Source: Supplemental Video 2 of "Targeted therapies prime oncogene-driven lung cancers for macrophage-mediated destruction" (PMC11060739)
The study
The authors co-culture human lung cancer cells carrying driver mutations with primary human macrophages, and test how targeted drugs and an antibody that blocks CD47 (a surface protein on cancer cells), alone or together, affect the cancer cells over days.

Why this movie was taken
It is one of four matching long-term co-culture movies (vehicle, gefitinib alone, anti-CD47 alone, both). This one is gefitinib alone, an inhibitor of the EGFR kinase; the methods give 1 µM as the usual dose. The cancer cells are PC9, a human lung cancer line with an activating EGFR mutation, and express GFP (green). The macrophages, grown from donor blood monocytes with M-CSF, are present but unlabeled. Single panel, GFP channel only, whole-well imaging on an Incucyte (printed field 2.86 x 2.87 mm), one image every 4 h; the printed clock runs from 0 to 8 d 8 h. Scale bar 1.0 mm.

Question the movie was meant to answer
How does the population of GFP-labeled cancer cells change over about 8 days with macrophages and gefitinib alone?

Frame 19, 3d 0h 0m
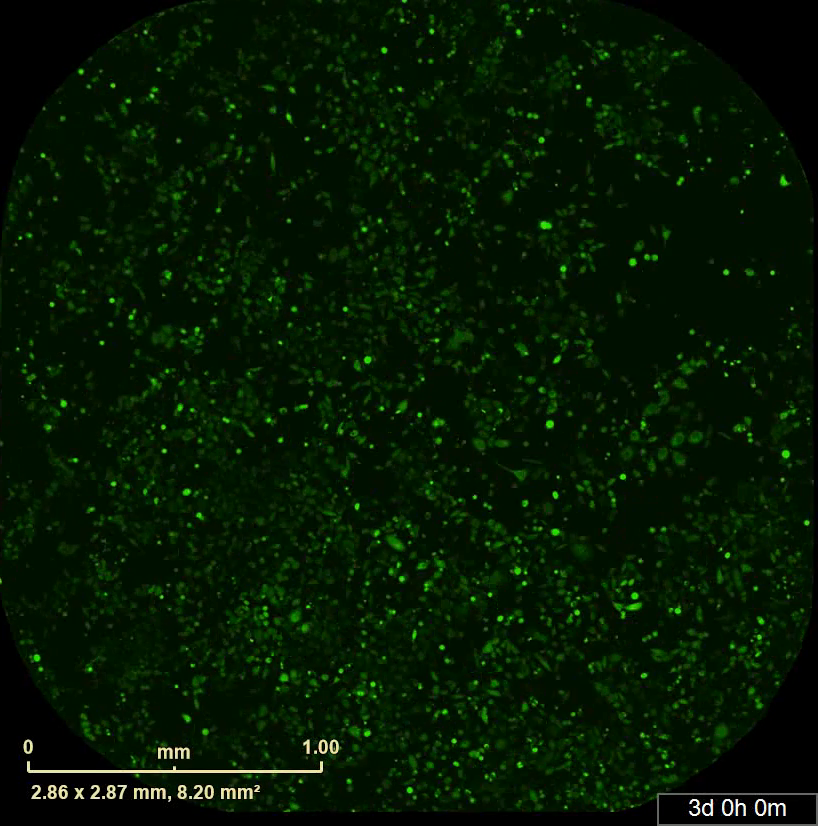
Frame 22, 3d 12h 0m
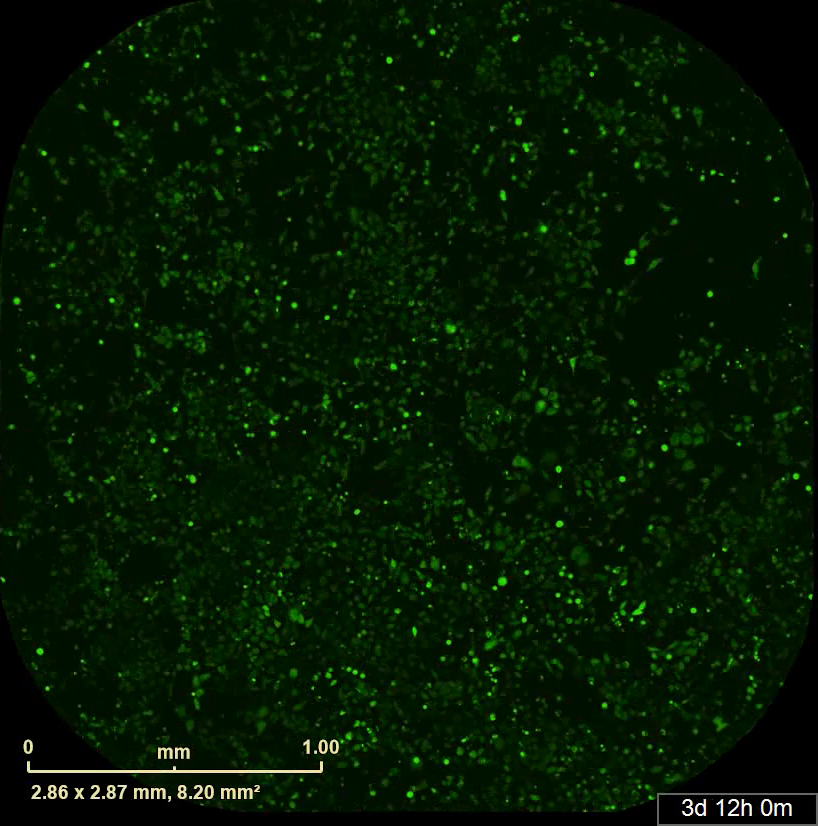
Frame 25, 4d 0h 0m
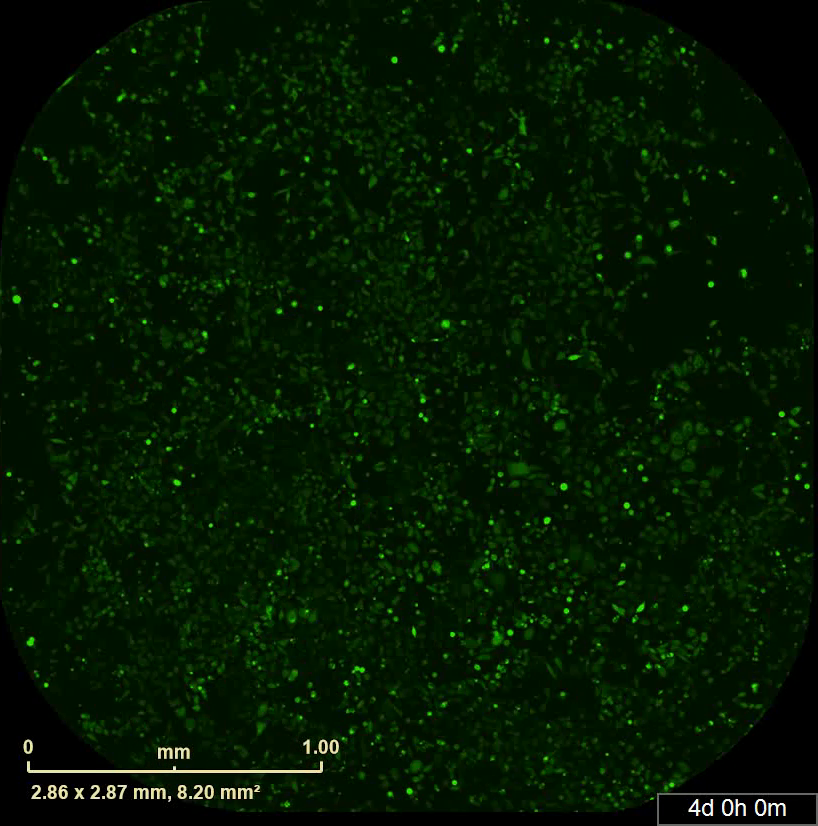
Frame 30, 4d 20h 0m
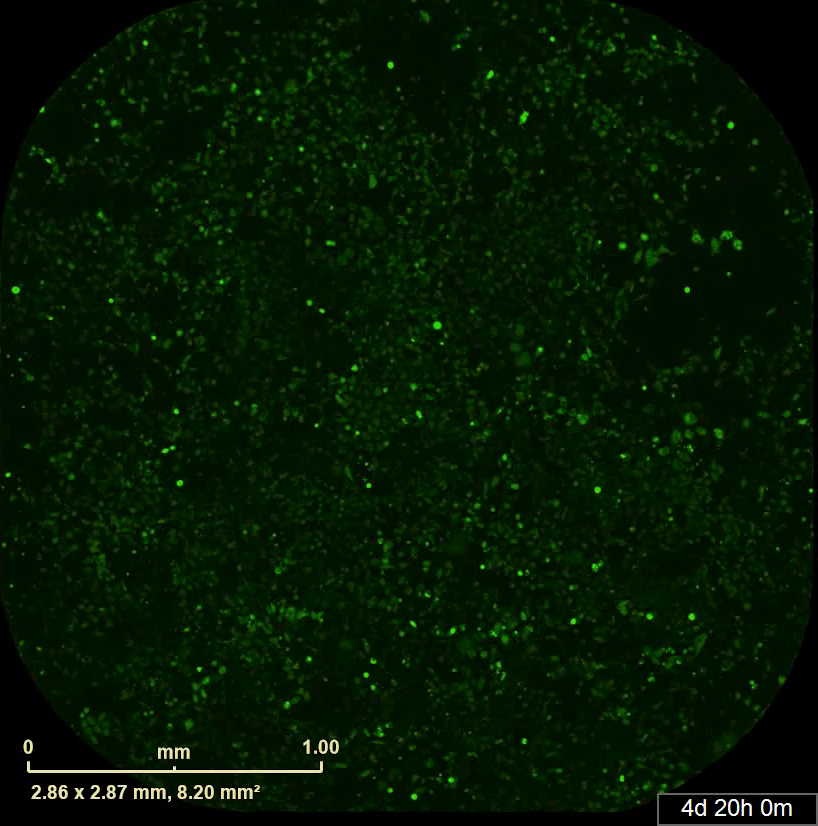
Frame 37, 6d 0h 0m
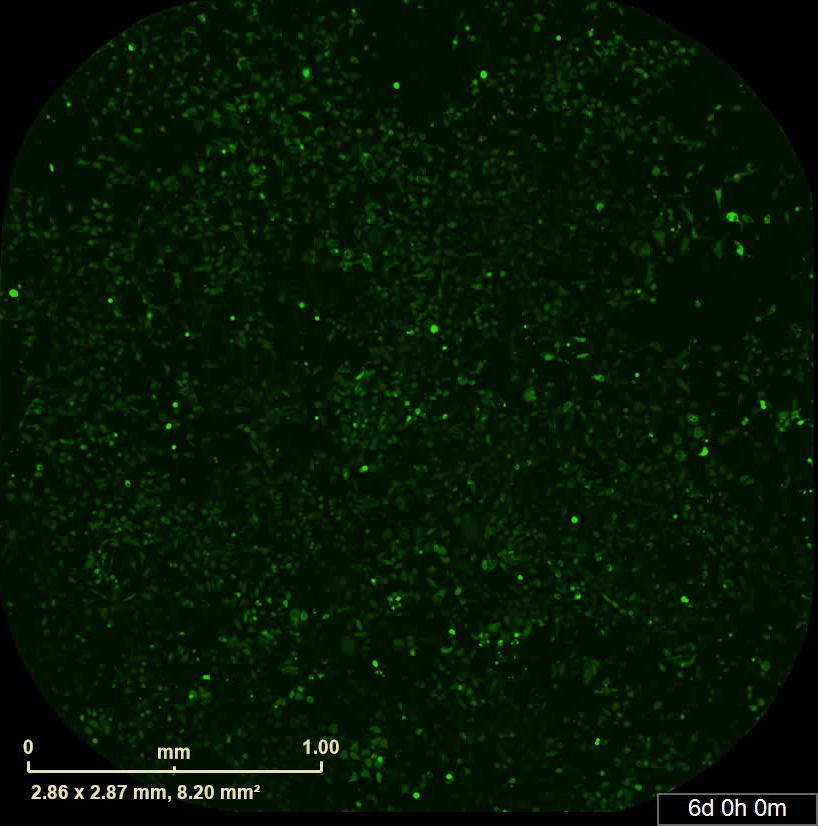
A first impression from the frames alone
Local fate inverts: the most densely seeded area becomes among the emptiest while a sparse area fills. Seen: the lower right wall began crowded, stopped gaining near 72 h and lost about three quarters of its cells after 64 h, while the upper right gained until about 144 h. A uniform drug effect on independent cells does not predict this. Inference: local density, nutrient or acid stress, or death signals between neighbours could set survival. The settling that crowded PC9 at that wall could also have crowded macrophages there, giving a high local effector ratio. Outward migration can explain part of it.

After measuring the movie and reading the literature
Crowded well edge thins; density rule not shown
In one gefitinib-treated well, the crowded lower-right edge stopped growing early and lost over half of its visible green cells while the sparse upper right filled in, but across the well only 3 of the 14 most crowded patches ended among the emptiest quarter, which is what chance would give.

The first reader saw the most crowded edge of a gefitinib well become nearly empty while a sparse area filled, and suggested that local density or macrophages set survival. The tests that would settle cause (tracking, a death marker, a macrophage map, replicate wells) cannot be run on one green channel.

The rule came out against the claim. Of 14 densest starting patches among 58, 3 ended in the emptiest quarter and 3 in the fullest, as chance would give, and only 1 ended below its own start. Starting and final density are unrelated (rho -0.03). The upper-left wall began as crowded as the lower right but kept 88% of its 72 h count, against 45%.

The local event is real. The lower-right wall went from 215 green spots/mm2 to 531-585 at 36-64 h and ended at 209; the sparse upper right rose from 45 to 260. Growth stopped nearer 32-64 h than 72 h, and loss is 58-70%. Dimming occurs throughout, but is too small to hide that many spots.

What generalises is timing. Crowded patches peak earlier (rho -0.46, shift-test p 0.008), also without the lower-right tiles. Slower growth in denser patches is stronger in vehicle, so it is not specific to gefitinib. With anti-CD47 dense patches survive better.

Bands drawn inward from the wall peak in turn while the whole sector gains to 96 h, so early thinning may be outward spread; this is inferred. Later all bands fall together, a net loss, in line with the whole-well rise and fall that the paper plots.

This ordinary account is incomplete. Simulated spreading, with or without density-limited growth, leaves the densest lower-right patch at 317-520/mm2 where 196 was observed, and predicts a start-to-end link that is absent. Some extra, patchy loss is needed. Macrophages are a fair candidate: the paper's flow data show about 55% of macrophages carrying GFP on day 4 of gefitinib alone, against about 27% in vehicle. That also means some green spots may be macrophages. Nothing shows where macrophages were.

The paper measures whole-well area only; its stills show patchy inhibitor wells without comment. Density-limited growth is known (PMC10378185), as is greater death of crowded cells under metabolic stress (PMC6063886). What remains new is a description of one corner of one well. Interest is low unless replicates with labelled macrophages repeat it.

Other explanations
1) Macrophages remove cells locally, with uneven macrophage density. For: Supp Fig 12C-D shows that on day 4 with gefitinib alone about 30% of live cells are CD45+ and about 55% of these are GFP+, against a few percent and about 27% in vehicle, so GFP uptake does occur under gefitinib alone; anti-CD47 survival is patchy and TKI stills have holes. Against: no macrophage map; nothing shows they crowd at this wall. About 20% as the main cause of the event; also the most plausible source of the extra loss above. 2) Crowding itself (nutrients, acid, neighbour death signals) sets survival. For: 72 h density vs retention rho -0.65, weakened by regression to the mean. Against: with independent frames and position controlled, -0.09 at 96 h, +0.13 at 120 h, -0.19 at 144 h; 11 of 14 densest tiles did not end in the emptiest quarter; upper-left wall kept 88%; vehicle grows far denser without loss. About 12%. 3) GFP dimming, focus, compression: real well-wide dimming, but too small for the spot loss; focus not measured. About 5% as main cause. 4) Selection of one extreme corner: consistent with 3 of 14, and part of the leading account.

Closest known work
Nearest opened: PMC11060739 (source), same assay, whole-well rise and fall, GFP uptake by macrophages; not analysed by place. PMC10378185 (opened): logistic growth and contact inhibition in live-imaged gastric cancer lines; same density-limited growth, no drug-plus-macrophage well. PMC6063886 (opened): dense cells more prone to apoptosis under hypoxia and glucose starvation; same direction as the crowding rival, different cells and stress. PMC2001630 (not opened, abstract): several cytotoxics kill less at high density, the opposite sign. Left as new: only a description of one corner's rise and fall within a gefitinib-macrophage well, and earlier peaking of denser patches there. No within-well match was found in 9 searches, which were short and title/abstract only.

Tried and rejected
Dimming as whole cause: rejected by scaling frames. Spread plus uniform growth: reproduces earlier peaks (rho -0.31 to -0.42) but not the vanished start-to-end link or the LR depth. Spread plus density-limited growth: same failure, which counts against my own simple reading. Whole-well rule that dense starts end empty: rejected, 3 of 14. Not possible here: cell tracking at 4 h spacing, macrophage mapping, death marker, replicate gefitinib wells, gefitinib wells without macrophages. Spot counts cannot separate PC9 from macrophages holding eaten GFP, which Supp Fig 12D shows are common, so 'cells' means green spots.

